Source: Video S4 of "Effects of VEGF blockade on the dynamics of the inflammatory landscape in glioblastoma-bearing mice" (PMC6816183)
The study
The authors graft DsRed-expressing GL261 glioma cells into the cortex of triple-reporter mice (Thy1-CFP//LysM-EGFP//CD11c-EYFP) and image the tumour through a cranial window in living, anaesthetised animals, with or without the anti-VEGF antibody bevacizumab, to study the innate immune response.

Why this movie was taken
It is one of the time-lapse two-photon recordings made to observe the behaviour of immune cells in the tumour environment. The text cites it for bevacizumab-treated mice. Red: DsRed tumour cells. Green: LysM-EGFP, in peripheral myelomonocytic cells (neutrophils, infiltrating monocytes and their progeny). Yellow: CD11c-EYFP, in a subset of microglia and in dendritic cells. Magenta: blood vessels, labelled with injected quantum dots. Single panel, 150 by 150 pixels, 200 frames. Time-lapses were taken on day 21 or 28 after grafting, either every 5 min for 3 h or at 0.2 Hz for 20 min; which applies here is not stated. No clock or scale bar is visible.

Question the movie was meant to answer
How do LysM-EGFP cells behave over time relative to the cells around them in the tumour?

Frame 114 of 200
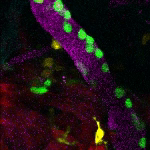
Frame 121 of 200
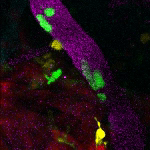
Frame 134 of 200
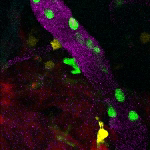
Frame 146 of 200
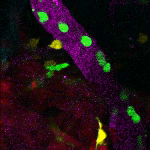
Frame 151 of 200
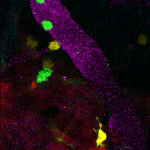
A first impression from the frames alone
A DsRed-bright body appears where the crawler had just been and is later revisited by it. In the frames shown, no discrete bright body is evident at this spot at 109 or 114. A small DsRed focus is present at 120, clearer by 131 and persistent to 200, while bulk tumour DsRed dims. The crawler left this site at about 115 to 120, returned at 154 and lay across the body until about 188. The notes treat the body as a given obstacle and do not explain how it arose. It could be tumour debris exposed or dropped during the first dwell, a tumour-cell fragment, or cargo of a faint cell beside it. Faint EGFP/EYFP-like signal lies next to it at 126, 137 and 200. Rising into focus is the main alternative.

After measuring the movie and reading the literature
Small red tumour fragment surfaces beside a crawling leukocyte
In one movie a tiny tumour-coloured body becomes visible where an immune cell was resting, but it appears while the cell is still there and flickers with focus, so this single event does not show that the crawling cell made or left it.

What could not be tested comes first: there is one event, no z-stack and no independent repeat (0 in 3 other movies), so the body's origin is unknown.

A leukocyte crawling at a glioma's edge pauses, bends and leaves; a small red body is then seen there, and the leukocyte later returns to lie on it. The reader asked whether the first visit produced it.

The body is real. Its red signal is no higher than its surroundings before the visit and well above them from frame 108 to the end, while the tumour fades. It is also in Video S2, the uncropped recording of this scene. The stated timing is wrong. The body is plain at 108, 110 and 115 with the crawler alongside, and a dim orange patch lies just above it at 100-106. Frames 109 and 114, where it was called absent, are dim frames of a flickering object.

The flicker tracks tumour brightness tens of pixels away in the same scan rows (rho 0.77, 42 frames; at most 0.25 after time shifts) but not in rows from 100 down. Brief axial movement, perhaps breathing (inference), therefore switches the body off and on. This shows focus sensitivity; it does not by itself prove that drift caused the first appearance. Slow changes in the field are evident, with one red cell brightening and another fading, yet by the end only 1 of 79 strong red foci in S2 had risen 2.5-fold, and that one is the body.

Beside it sits faint green signal that precedes the crawler (above 45-47 of 48 comparison patches at frames 60-83). A neighbouring yellow cell carries a red spot that shifts with it (1 seen), and the same group reported such inclusions in 30% of CD11c cells but rarely in LysM cells (PMC4872227). I therefore favour a tumour fragment held by or stuck to the faint cell, narrowly over free debris; both come into focus rather than being made. My first support for this, green rising as red falls, lost significance with a wider mask, so ownership is untested.

Release by the crawler is least favoured of the biological readings: no red was found inside it beforehand (14 sampled frames), though compression makes that insensitive. Mechanical uncovering by the retracting limb remains possible.

The caption reports that the cell 'contacts twice a tumor-DsRed cell' and Fig 7b shows the first contact. The revisit is in print; the appearance is not. By eye from the Fig S2 scale bar, about 1 micrometre per pixel, the body is fragment-sized (inference). Low score.

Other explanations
1. Free tumour debris or thin tumour process moving into focus, not owned by the faint cell (about 38%). For: row-locked flicker, structures fading and brightening in opposite directions, growth to frame 200, newly appearing foci common in S1. Against: only this focus rose strongly in S2 (1 of 79).
2. Exposed, displaced or pulled into plane by the crawler (about 11%). For: the short limb retracts along x~33 at S4 97-106, and the orange patch goes from y~82 to y~85; position and time coincide, and no other S2 focus behaved like this. Against: one event; the centroid is biased by masking green pixels.
3. Dropped as cargo by the crawler (about 5%). For: place and time. Against: zero yellow pixels within the search box in the 14 sampled frames before 154; but red inside bright green is disturbed by compression, so this is a weak negative.
4. Imaging or codec artefact (about 1%): against, it is present in two separately encoded files of the recording and persists for about 90 frames.

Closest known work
PMC4872227 (opened, passages; figures not viewed), same group and model without Bev: contacts of EGFP+ or EYFP+ cells with DsRed GL261 cells sometimes gave phagocytic events; red inclusions in 30% of CD11c-EYFP+ cells (3 mice), rare in LysM-EGFP+ cells; the Fig 6e,f legend describes cells that phagocytised a DsRed tumour fragment. Same: small DsRed fragments with myeloid cells. Left as new: only the frame-by-frame appearance of one such body and a second visit by one crawler. PMC6816183 (opened): reports the two contacts of this cell. PMC3932518 (opened): CD11c cells around tumour cells; no match for fragment or phagocytosis terms. PMC4746826 and PMC5124743: search results only.

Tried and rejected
Went against my reading: the anti-phase of body and neighbour green weakened to rho -0.26, p=0.10 with a wider crawler mask; no other S2 focus rose with the supposed drift; a whole-template focus index and red haze above the body did not track the flicker (rho about 0); blue/magenta in the control strip gave a weak rho of -0.35, p=0.02; lateral jitter is small but correlates weakly (rho -0.37, p=0.01). The neighbour strip was picked after seeing a check, then confirmed in S4 without duplicate frames and against time shifts, which is the same recording and not independent. The body itself misses 2.5-fold at 116-150 because tumour texture raises its early local maximum, so that count is not sensitive to it. The S1 emergence count comes from a movie with more change of plane and is a loose null. An S2 trace failed on a missing value. Co-movement of body and faint cell: uninformative. Searches in checks found nothing closer.

